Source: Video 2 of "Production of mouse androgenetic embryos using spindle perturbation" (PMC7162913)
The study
The authors treat mouse oocytes arrested at metaphase of the second meiosis with low doses of nocodazole, a microtubule-destabilizing drug, then fertilize them in vitro or activate them without sperm, and examine the spindle, chromosomes and cell division.

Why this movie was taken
It follows chromosomes live in a single drug-treated oocyte. The oocyte, stripped of cumulus cells and injected with mRNA for Histone H2B-mRFP1 (magenta, chromosomes), was placed in strontium-containing activation medium (no sperm) with 0.08 µg/ml nocodazole, under mineral oil at 37 °C. Microtubules are not labelled. Single panel: magenta merged with bright-field (grey). Spinning-disk confocal, 60× objective; the methods give z-stacks of 16 planes at 1 µm intervals. The printed clock (hr:min) runs from 00:00 to 01:40 over 21 frames, so about 5 min per frame if evenly spaced; the matching figure counts time from activation. No scale bar is visible in the frames seen.

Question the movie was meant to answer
How do the chromosomes and the shape of the oocyte behave after activation when microtubules are mildly perturbed?

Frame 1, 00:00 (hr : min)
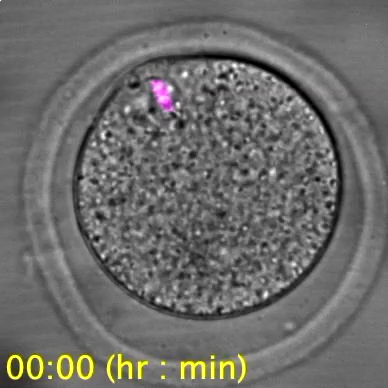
This is a mouse egg held at metaphase II inside its zona pellucida, the glycoprotein shell separated from the egg by the perivitelline space. Cytostatic factor activity, through Emi2, restrains APC/C and keeps cyclin B–CDK1 high and sister chromatids joined. Strontium replaces the sperm's signal by driving calcium oscillations. In normal eggs these lead to Emi2 destruction, then APC/C removes securin and cyclin B and the sisters separate. The spindle, which lies parallel to the cortex, rotates so that one chromatid set is pinched off in a small second polar body. Chromatin near the membrane also signals through Ran-GTP to build an actin cap, so the chromosomes help decide where the cortex deforms. Low nocodazole tests how far separation, rotation and this very unequal division depend on intact microtubules.

The egg still looks to be in metaphase: H2B-mRFP1 marks a single compact bar of chromosomes close to the cortex, with no split into two sets. The bar runs roughly along the egg's radius, so a spindle, if still bipolar, would probably lie parallel to the surface, although microtubules are unlabelled. The neighbouring cortex is somewhat flattened over granule-poor cytoplasm, consistent with an actin cap. The egg is otherwise round, with no furrow, and no first polar body is evident in this view.

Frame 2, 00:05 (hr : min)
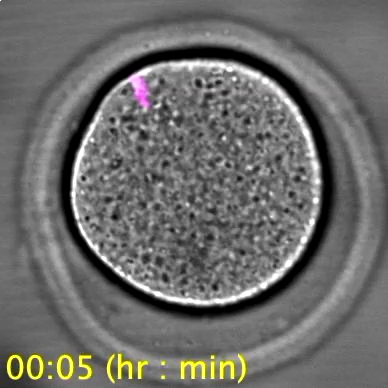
The egg still shows no sign of leaving metaphase II: H2B-mRFP1 marks one undivided bar, about as long as before and still roughly radial, so neither sister separation nor spindle rotation is visible. In normally activated eggs, calcium signalling takes some time to bring down securin and cyclin B, so a lack of anaphase at five minutes need not be a nocodazole effect.

The outer end of the bar now appears to reach the cortex, where a small gap lay before. Chromosomes may have been drawn outward: in other mouse eggs, Arp2/3-driven actin flow beneath the cap pushes the spindle toward the membrane, a force that should survive mild microtubule loss. However, the focal plane has changed, moving the apparent egg edge, so this contact is tentative. The cortex beside the chromosomes remains flattened, with no furrow or polar-body bulge.

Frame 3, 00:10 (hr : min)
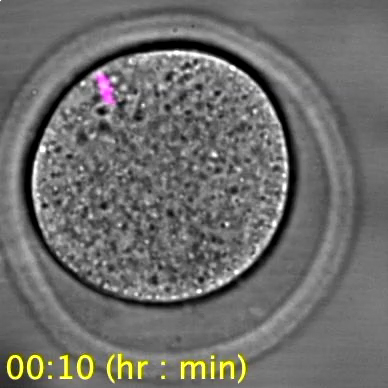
The egg still holds its chromosomes in a metaphase II-like arrangement ten minutes into the recording. H2B-mRFP1 marks one bar of unchanged length and width, still roughly radial, with no gap to indicate that the sisters have parted. Cohesin probably still joins them while cyclin B and securin remain high enough to restrain anaphase.

The bar's outer end remains at or very near the cortex in this second focal position, which strengthens the earlier suggestion of contact. The egg and zona moved together, so their displacement is not chromosome migration. The cortex beside the chromosomes now curves more smoothly, where it was flattened before. Its tension or actin cap may have relaxed or been remodelled, but focus has changed again, so this could simply be a different optical section. There is still no furrow or polar-body bulge.

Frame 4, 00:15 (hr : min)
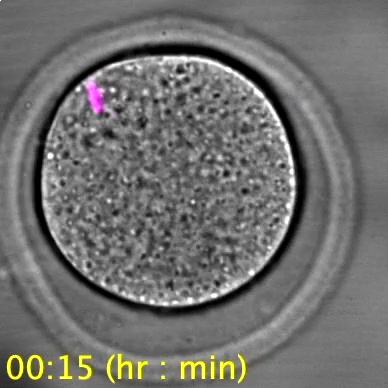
The egg still has not entered a recognisable anaphase: H2B-mRFP1 marks one undivided chromosome plate that keeps nearly the same length and width. A faint wisp lies at its inner end. This could be a chromosome sitting loosely on the plate where nocodazole has weakened its kinetochore attachments, but it is dim, and the plate itself shows no loosening.

The chromosomes have shifted relative to the egg. The egg moved slightly within the zona while the bar moved the other way, ending nearer the surface and more oblique to the radius. Actin flow toward the cap could push the plate outward and tip it, and a remaining spindle might be starting to turn. Egg rolling, or stage drift between the fluorescence and bright-field exposures, could also cause this offset, so migration is unproven. The neighbouring cortex looks flattened again, which weakens the earlier idea that its cap had relaxed. No furrow or bulge has formed.

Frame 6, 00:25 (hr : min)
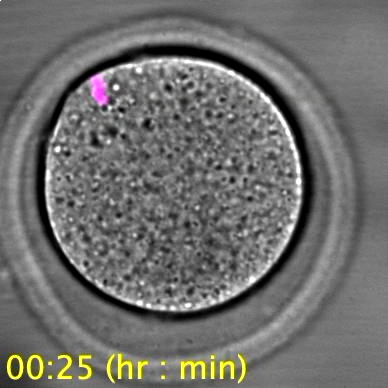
The egg still has not visibly separated its sisters, but the chromosomes seem to be settling against the cortex. H2B-mRFP1 marks one plate whose length and width hold steady over these ten minutes, so the whole plate has moved outward without compacting, and its outer end comes to lie flush with the egg surface. The faint inner wisp is still there at 00:20 but gone by 00:25. It may have been a loosely aligned chromosome drawn back into the plate, or it may have left the view.

Nearby cytoplasmic granules do not make the same outward shift, which favours real movement toward the cortex over whole-egg rolling. Actin flow beneath the cap is still a plausible driver. The cortex beside the chromosomes now looks more angular, with a blunt shoulder between two flattened stretches. This hints at uneven cortical tension, perhaps from actomyosin around the cap, but there is no furrow or clear polar-body bulge.

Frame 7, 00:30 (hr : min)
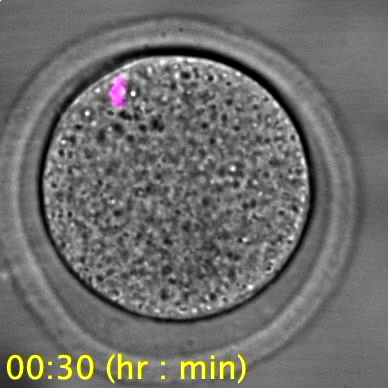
The egg still has not visibly separated its sisters at 30 minutes, but the metaphase plate begins to change. H2B-mRFP1 marks one continuous mass of about the same length that is now roughly a tenth wider and more ragged through its middle, the first widening beyond the scatter of earlier frames. If APC/C has begun to act, cohesin could be loosening. Individual chromosomes could also be drifting out of alignment where nocodazole has weakened their attachments, though a different tilt would look much the same.

The chromosomes now lie just beneath the cortex with a small gap, so the earlier flush contact was either brief or partly an effect of focus, and it does not support steady outward migration. They moved sideways together with the bright granule next to them, which suggests that the egg or its local cytoplasm turned, carrying both along.

The surface over and beside the chromosomes has lost its crisp outline, and a faint grey band lies against it on the outside, while the rim away from the chromosomes stays sharp. This local blur could be the actin cap starting to bulge above or below the focal plane, as it does in other activated mouse eggs even when nocodazole removes the spindle (PMC3179692). The focus has changed, and first polar body remnants are another possibility. No furrow is visible.

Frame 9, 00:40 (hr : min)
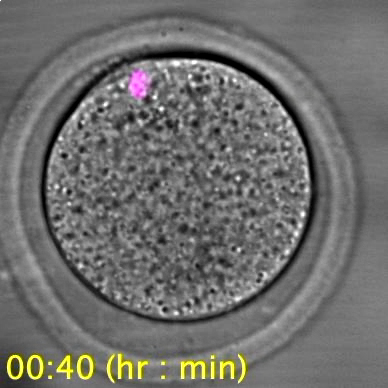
The egg may be edging toward anaphase, but its sisters have not visibly parted. Over these ten minutes the H2B-mRFP1 mass changes steadily from a bar to a stubby oval, becoming about a fifth wider and a tenth shorter, with no central gap. Thickening across a plate is what early loss of cohesion would produce, if APC/C has begun to free separase. Chromosomes scattering on a nocodazole-weakened spindle, or a plate turning toward a face-on view, would look similar.

The chromosomes move along the cortex together with the nearby bright granule and the dark granule cluster beneath them. This continued co-movement strengthens the case for the egg or its local cytoplasm turning, rather than a spindle travelling by itself.

The cortex beside the chromosomes has flattened again, ending in a blunt shoulder close to them. The band outside this stretch turns granular at 00:35 and 00:40, while the rest of the egg's rim stays smooth. It looks like a low cytoplasmic bulge rising over the actin cap, mostly out of the focal plane, though first polar body remnants lying there cannot be excluded. No furrow is visible.

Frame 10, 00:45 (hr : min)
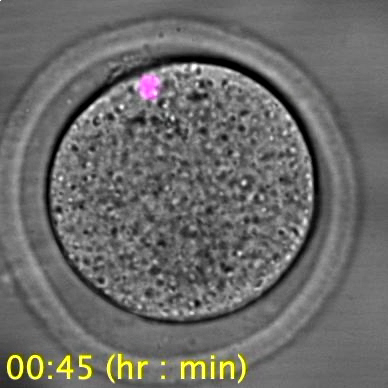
The egg's chromosomes are gathering into a rounder cluster, still without visible sister separation. The H2B-mRFP1 mass shortens along its former long axis while its width grows slightly, and it looks more evenly bright. A metaphase plate simply turned face-on should keep its full diameter, so this shortening makes rotation alone a weaker explanation. In an untreated egg of this study the plate rounds up in much the same way, and two separate sets follow within five minutes. The rounding here may therefore be the start of an anaphase that a nocodazole-weakened spindle cannot carry through, or chromosomes clumping as the spindle shortens. With no central gap, the two cannot be told apart.

The chromosomes move further along the cortex with the dark granules beneath them, more than the egg as a whole shifts, which again fits local or whole-egg turning. The cortex now lies closer to them in a long oblique flat stretch, and the blunt shoulder is softer. Actomyosin tension around the cap could produce this. The granular material outside the cortex is plainer and has moved along with the chromosomes, which favours a bulge of the overlying cap over loose debris, although remnants of an attached first polar body would also turn with the egg. There is no furrow or closed second polar body.

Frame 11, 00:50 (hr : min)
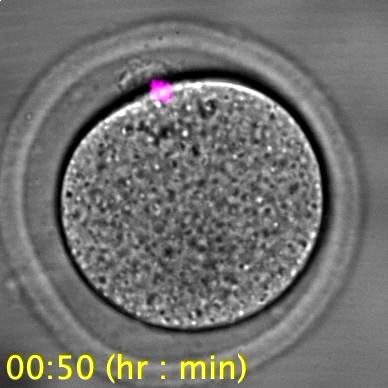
The egg's chromosomes now lie right at its margin, still as one rounded H2B-mRFP1 cluster of about the same size, with no visible gap between sisters. They move sideways with the egg, but where the egg edge draws back from the zona they barely follow, so their outer part overlaps the dark border. The dark granules beneath them drop further behind, which favours some outward movement on top of the earlier turning. Actin flow toward the cap, or a cortex pulling taut over a shrunken spindle, could produce this. The focal level has clearly changed, however, and fluorescence from other depths may overlie the edge, so the chromosomes need not have left the egg body.

The egg is plainly flattened on the chromosome side, more than in the preceding frames, consistent with rising actomyosin tension as it exits metaphase, though focus could contribute. The granular material stands out further into the perivitelline space, directly over and beside the chromosomes. That position suits a protrusion of the cap drawing cytoplasm outward ahead of the chromosomes, but first polar body remnants remain possible. No furrow or closed membrane around it is visible.

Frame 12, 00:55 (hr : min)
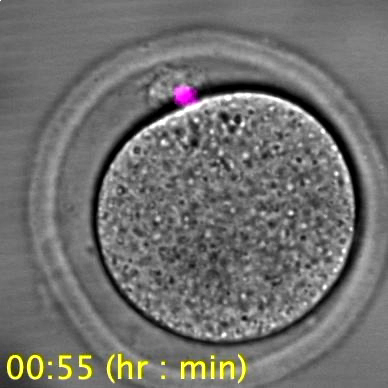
The egg now appears to be pushing its whole visible chromosome set outward. The H2B-mRFP1 cluster stays compact and rounded, and lies almost entirely beyond the egg's bright edge. Although egg and zona shifted together, the cluster lagged that shift and moved clearly outward relative to both the cortex and the granules beneath. This strengthens the case for real expulsion, though signal from another depth could still overlie the edge.

No labelled set is visible inside the egg, where normal anaphase would leave one. Undivided chromosomes on a nocodazole-weakened spindle could be driven out together by the polarized cortex, without microtubules holding one set back. In other activated mouse eggs, chromosomes that low nocodazole detaches from the spindle do move toward that cortex (PMC8448345). A hidden sister set remains possible.

The material outside is broader and granular, and it touches the cluster, as expected if it is a cytoplasmic bulge carrying the chromosomes; a first polar body remnant in that place is less likely. The egg edge beneath is flattened but looks continuous, with no furrow or neck in this plane.

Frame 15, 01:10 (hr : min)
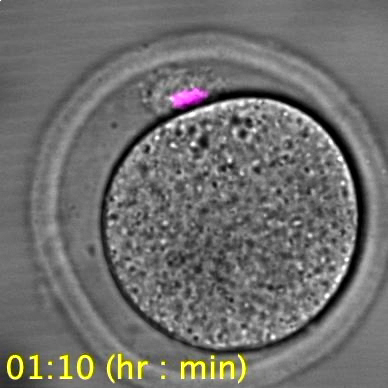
The egg continues to hold its one visible chromosome set beyond its sharp margin, and the chromosomes are now changing arrangement there rather than travelling further out. Over these 15 minutes the H2B-mRFP1 cluster steadily lengthens and thins from a rounded spot into a bar almost parallel to the egg surface. A plate lying this way would suggest that a remaining spindle has turned toward the radius. Sisters could instead be starting to spread along the cortex, or the set could be flattening inside a small protrusion; no gap yet reveals anaphase.

The bar largely follows the egg's small shift and stays at the base of the granular material, which broadens to both sides of it. That favours a cytoplasmic bulge still attached to the egg, probably shaped by cortical actomyosin, over loose polar-body debris. Signal or material at another depth remains possible. The egg edge beneath stays flattened and smooth, no constricting neck is visible, and no second chromosome set appears inside.

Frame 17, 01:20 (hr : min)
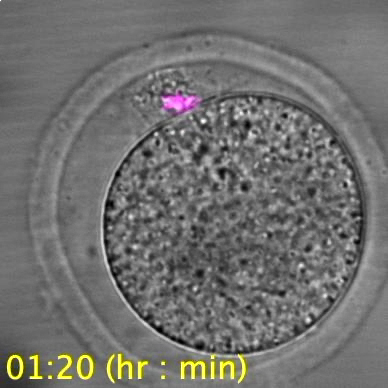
The egg keeps its only visible chromosome set outside its main body, inside the granular protrusion, and the set begins to turn there. H2B-mRFP1 marks a mass of unchanged length that becomes ragged and uneven, with one end tapering along the cortex while the other starts to lift away from it. The bar was almost parallel to the surface at 01:10 and is about twenty degrees off it by 01:20. Sisters or whole chromosomes may be coming loose as cohesion or kinetochore attachments fail, but no two sets separate, so this is still not a recognisable anaphase.

With the egg edge now in better focus, the edge runs beneath the chromosomes and only their inner side touches it, which supports the view that the set has passed beyond the egg's margin. The granular material has a domed outline that encloses the chromosomes and reaches toward the zona, and faint lines run from it to the egg surface. This favours a broad-based protrusion, about a quarter of the egg's diameter across, probably shaped by cortical actomyosin, though a degenerating first polar body pressed against the egg remains possible. No neck is clearly constricting, and no labelled set appears inside the egg.

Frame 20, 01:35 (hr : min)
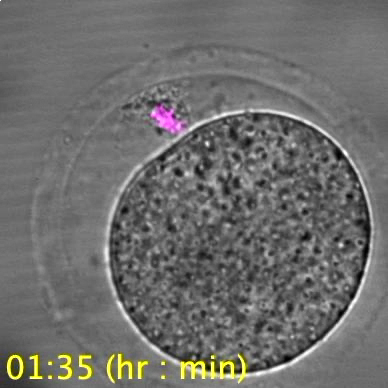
The egg holds its only visible chromosome set in the granular protrusion, and the set is swinging upright there. The H2B-mRFP1 bar turns a little with each frame to 01:30, then in one larger step by 01:35, so that it goes from a shallow angle to the surface to a steep one. Its inner end stays on the egg edge while its outer end rises further among the granules. Egg and zona shift together, so their displacement adds nothing, but the bar's reach beyond the edge does increase, consistent with continued extrusion. The last, largest step coincides with a focus change.

The granular protrusion looks somewhat narrower, and the cortex beneath it is flattened and may dip slightly, consistent with actomyosin closing in around its base, but no furrow or severed neck is visible. A narrowing protrusion could itself force a bar lying across it to turn along its axis. Cortical force may be holding out an undivided set whose nocodazole-weakened spindle cannot keep one half inside. The bar ends no longer than it began and opens no gap, so the turn is not an anaphase along the radius. No labelled set appears in the egg; one outside the imaged planes remains possible.

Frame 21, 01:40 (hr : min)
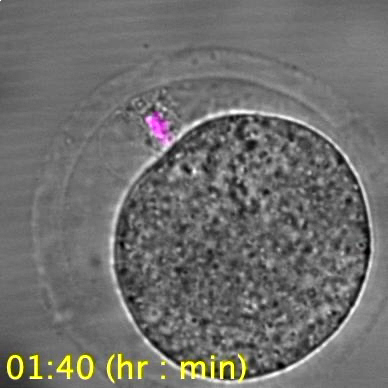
The egg ends the movie with its only visible chromosome set apparently being pushed out whole. The H2B-mRFP1 bar turns further, to lie almost along the egg's radius, with its outer end among the granules and its faint, tapering inner end on the egg edge. Its inner end and the granules at the protrusion's base shift along the cortex while the outermost granules hardly move, so the whole protrusion now looks like a narrow column standing on the egg with the chromosomes along its axis.

The bar gets no longer and opens no gap, so the sisters show no anaphase separation. The cortex beneath now bends inward into a shallow dip. Actomyosin could be drawing in the base of the protrusion: in another nocodazole-treated egg of this study, anillin, a contractile-ring protein, gathers just beneath the expelled chromosomes. Here no ring is labelled and no closed neck is visible.

Probably, the nocodazole-weakened spindle failed to keep one sister set inside while cortical contraction still worked. The movie cannot show that expulsion is complete, that sisters stayed joined, or that no chromosomes remain outside the imaged planes.

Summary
A mouse egg in metaphase II normally separates its sister chromatids on a spindle, keeping one set and pinching the other into a second polar body. Chromosomes near the membrane also organise the actin cap, so spindle and cortex must act together. Here H2B-mRFP1 marks one bar near the cortex at 00:00. It comes close to the surface by 00:15–00:25, begins to widen at 00:30 and is a rounded cluster by 00:45, without visible sister separation. Over the same period granular material appears outside the cortex beside and over the chromosomes (a faint band at 00:30, granular by 00:35, plain by 00:45), probably a protrusion of the cap. At 00:50–00:55 the cluster passes beyond the egg's margin into it, and the egg surface beneath flattens. The cluster becomes a bar parallel to the surface by 01:10, then turns steadily until it is almost radial at 01:40, as the protrusion narrows. No labelled set is seen in the egg. Probably, nocodazole weakened the spindle's hold on the chromosomes while cortical actomyosin still pushed outward, but neither microtubules nor actin were labelled.

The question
The movie answers this largely. After activation, the only visible chromosome set leaves the egg body as a unit, into what is most likely a cytoplasmic protrusion (00:50, 01:20, 01:40), instead of splitting into two sets. The egg stays nearly round, flattens under the protrusion from 00:50 and ends with a shallow dip there (01:40). Untreated eggs filmed in the same study show two sets within about ten minutes of their metaphase frame, and later one stays in the egg; in other nocodazole-treated eggs the chromosomes also stay together, and anillin gathers beneath an expelled mass. This supports nocodazole as the cause, although the clocks of the movies may not start at the same point. Focus changes blur the exact moment of exit. First polar body remnants could contribute to the granular material. Completed cytokinesis, disjunction of sisters within the mass and chromosomes outside the imaged planes cannot be judged.

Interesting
First, the granular bulge appears before the chromosomes enter it (00:30–00:50). In other mouse eggs the cap protrudes on activation even without spindle microtubules (PMC3179692), so the cortex may build the pocket first and the chromosomes follow. Confidence is moderate, because focus changes also affect when the bulge is seen. Labelled actin and membrane in three dimensions would give the true order.

Second, the rounding at 00:40–00:45 resembles the brief rounding that precedes separation in an untreated egg, but here no split follows. Sisters may have lost cohesion without being pulled apart. In another nocodazole-treated egg the midzone protein PRC1, which marks anaphase in controls, collects around one unsegregated mass from about 00:55, which suggests that the cell cycle moves on. Cohesin and cyclin B reporters with kinetochore counts would test this. The chromosomes are still compact at 01:40, with no pronucleus.

Third, the mass turns through most of a right angle inside the protrusion (01:10–01:40). I am sure of the reorientation and unsure of its cause: a remnant spindle may be turning, or a narrowing protrusion may squeeze the mass into line. Labelled tubulin, and inhibition of myosin after 01:10, would distinguish these.

